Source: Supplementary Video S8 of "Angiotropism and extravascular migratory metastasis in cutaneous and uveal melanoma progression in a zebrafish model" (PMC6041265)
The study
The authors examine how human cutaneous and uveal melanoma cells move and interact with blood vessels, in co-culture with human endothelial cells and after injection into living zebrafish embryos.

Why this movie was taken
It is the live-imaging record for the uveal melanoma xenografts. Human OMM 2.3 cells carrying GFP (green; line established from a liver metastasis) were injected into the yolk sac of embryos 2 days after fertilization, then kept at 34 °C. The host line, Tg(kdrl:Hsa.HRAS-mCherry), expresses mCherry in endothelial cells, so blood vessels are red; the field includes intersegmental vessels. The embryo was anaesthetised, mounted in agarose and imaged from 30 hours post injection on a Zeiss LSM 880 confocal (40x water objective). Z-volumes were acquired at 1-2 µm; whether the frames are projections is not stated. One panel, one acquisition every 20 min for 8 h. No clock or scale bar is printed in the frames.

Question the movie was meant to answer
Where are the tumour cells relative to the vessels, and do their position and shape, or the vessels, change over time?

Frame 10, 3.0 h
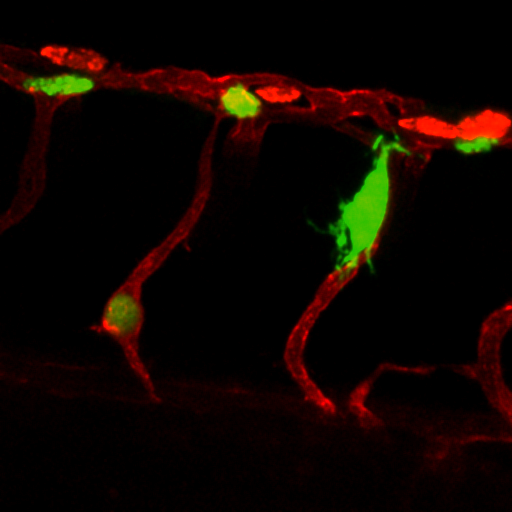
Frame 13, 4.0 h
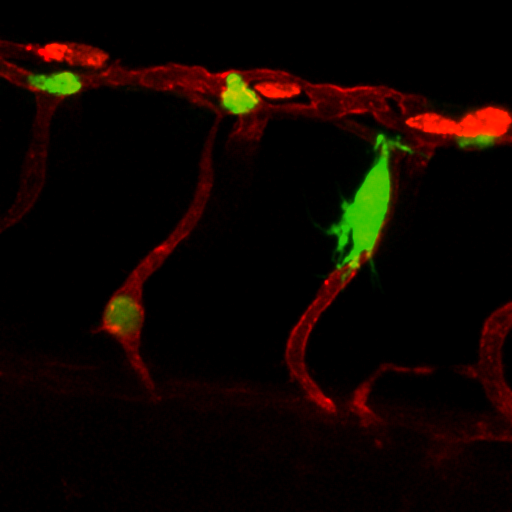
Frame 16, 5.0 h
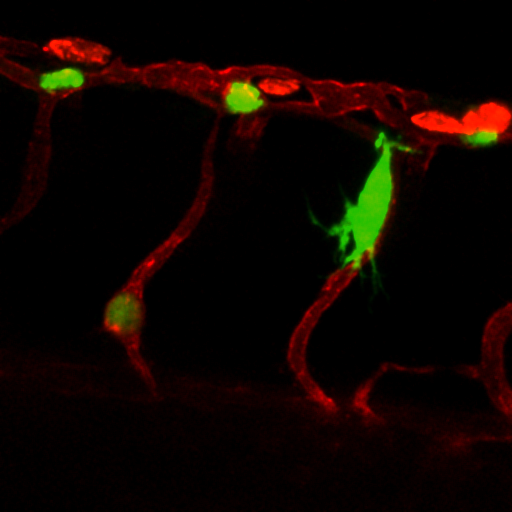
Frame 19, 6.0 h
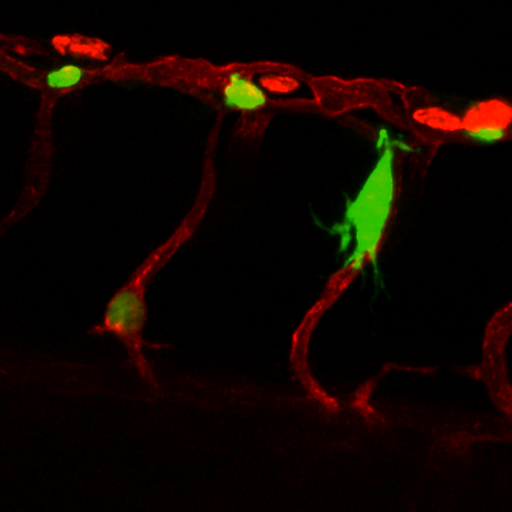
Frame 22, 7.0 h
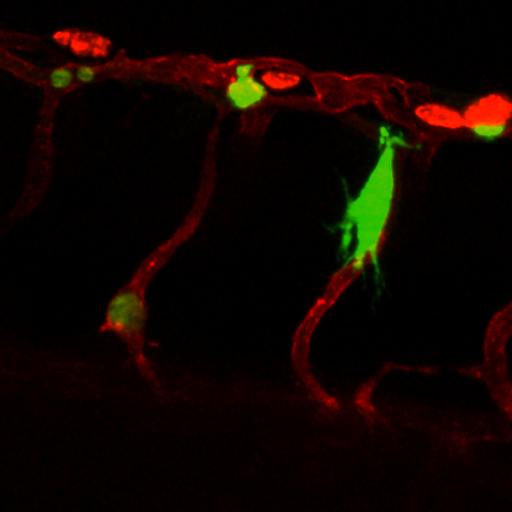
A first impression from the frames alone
Slow shrinkage precedes break-up of one junction cell into two spheres. Seen: this cell sends and withdraws lobes (0-2 h), spreads along the dorsal vessel (2.7-3.0 h), shrinks steadily to a small smooth oval by 6.3 h, and is two unequal smooth spheres at 6.7 h. Its neighbours keep their size and brightness. Known: many disseminated cells die after arrest, and apoptotic cells usually shrink before fragmenting. Inference: the three-hour shrinkage is an early visible sign of death, and the spreading may be a last adhesive attempt or moulding by the lumen. What singles out this cell from its equally placed neighbour is unexplained.

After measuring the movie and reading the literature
A tumour cell shrinks, splits and fades away
One human eye-melanoma cell lodged at a blood-vessel junction in a young zebrafish got smaller over about four hours, came apart into two balls and lost nearly all its fluorescence within the next 80 minutes, which most likely shows an ordinary cell death filmed once.

One of five green tumour bodies in this movie shrinks, splits and fades; the film holds no death marker, so its death is inferred. It lies where an intersegmental vessel meets the dorsal vessel.

The sequence is real. For two hours the cell pushes lobes into the vessel mouth and withdraws them, with no trend in size. At about 2.7 h it stretches along the dorsal vessel, its left end dim and pitted. Its outline then falls from 1153 to 630 pixels by 6.3 h, almost without interruption, at every threshold tried, and at 6.7 h it is two unequal spheres.

Three measurements temper the first reader's account. Area rises by a third at the split, so the last outlines overstate the loss; a noisy volume estimate suggests about 40%, in steps. Only two of four neighbours keep both size and brightness. And the right-edge cell, partly hidden under red, loses almost the same share of visible area over the same hours without breaking. Shrinkage therefore led to break-up in one of two bodies, and cannot be called an early warning.

The strongest evidence lies after the frames named. Within 20 min of the split both spheres lose over half their displayed green, and by 8 h they are near background. All four other bodies keep their signal over these frames, and red at the same spots falls far less. Bleaching or general defocus would not do this. The larger sphere keeps its diameter; the smaller does not, so some movement in depth remains possible.

The best reading is death of an arrested cell: shrinkage, separation, then loss of soluble GFP as membranes fail. Shrinkage before fragmentation and GFP leakage at terminal death are established. Two adherent cells dying together, cytoplasm shed into the flow, or uptake by an unlabelled macrophage stay open. A last adhesive attempt is untested; moulding by the lumen is as good.

The event does not recur in the cutaneous melanoma movie, whose three followed bodies persist, and no second embryo with this line is available. The paper marks this cell as putatively intravascular and says nothing of its fate; the zoomed video crops it out.

The outcome is known. Caspase-sensor breast cancer cells die in zebrafish circulation, with better survival outside intersegmental vessels, and this uveal line engrafts poorly in zebrafish. What remains is one detailed example, and a caution that one of the paper's 'intravascular cells' was probably dying while filmed.

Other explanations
1. Two cells from the start that rounded up and separated (about 15%, can coexist with death). For: trilobed at frame 1; the Fig 6 legend says 'melanoma cells' at the asterisk; a dim pitted and a bright smooth part at 2.7-4.7 h. Against: one smooth body in frames 17-20; both parts would have to fade together.
2. Division (under 3%). For: rounding then two spheres. Against: unequal, small, both lose most green within 80 min. No nuclear label, so not formally excluded.
3. Rotation or movement in depth (about 10% as main cause of the shrinkage; lower for the fading). For: 33% area rebound; smaller sphere's outline declines; projection unstated. Against: the two spheres hold less than the earlier volume estimate; larger sphere keeps its diameter; local red persists.
4. Cytoplasm shed into the bloodstream (about 15% as contributor). For: pitted left end thins and vanishes. Against: no detached green piece seen before frame 21, but fast ones would be missed.
5. Uptake by a host phagocyte, GFP quenched by acid (about 15% for the fading). For: recognisable outline while green falls. Against: no host cell visible, but macrophages are unlabelled, so not excluded.
6. Bleaching, scaling or laser change (under 2% for the fading): 4 of 4 other bodies do not do it. It may explain the slow dimming of the lower trapped cell.

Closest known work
Nearest: PMC5226580 (opened): most MCF7 cells with a caspase sensor underwent apoptosis in zebrafish circulation within 24 h, and 231 cells outside intersegmental vessels survived better than those inside. Same: human tumour cells arrested in zebrafish vessels die. Differs: breast lines, caspase-verified population rates; no shape time course in the passages read. Left as new: only the 20-min shape record of one uveal melanoma cell.
PMC10272172 (opened): OMM2.3 has low engraftment in zebrafish at 6 days; same line, endpoint only.
PMC3901126 (opened): early and late apoptotic shrinkage before fragmentation, in culture.
PMC6100089 (opened): GFP loss by leakage at terminal cell death, in culture.
PMC8884137, PMC7139560, PMC7411039 (opened): zebrafish xenografts with apoptosis readouts or long imaging; no matching sequence in passages read.
PMC8720079 (abstract only): membrane perforation in secondary necrosis.

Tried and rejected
A first box clipped the cell as the dorsal side drifted up and exaggerated the shrinkage; redone. Integrated brightness rejected because green is clipped. My earlier wording that both spheres keep a constant outline was wrong: only the larger does. My earlier wording that three neighbours kept their signal is replaced by 4 of 4 over frames 21-25. The Fig 6 scale bar was not checked, so no micrometres are given. Eight searches found no report of this exact sequence in uveal melanoma; a limited search only.

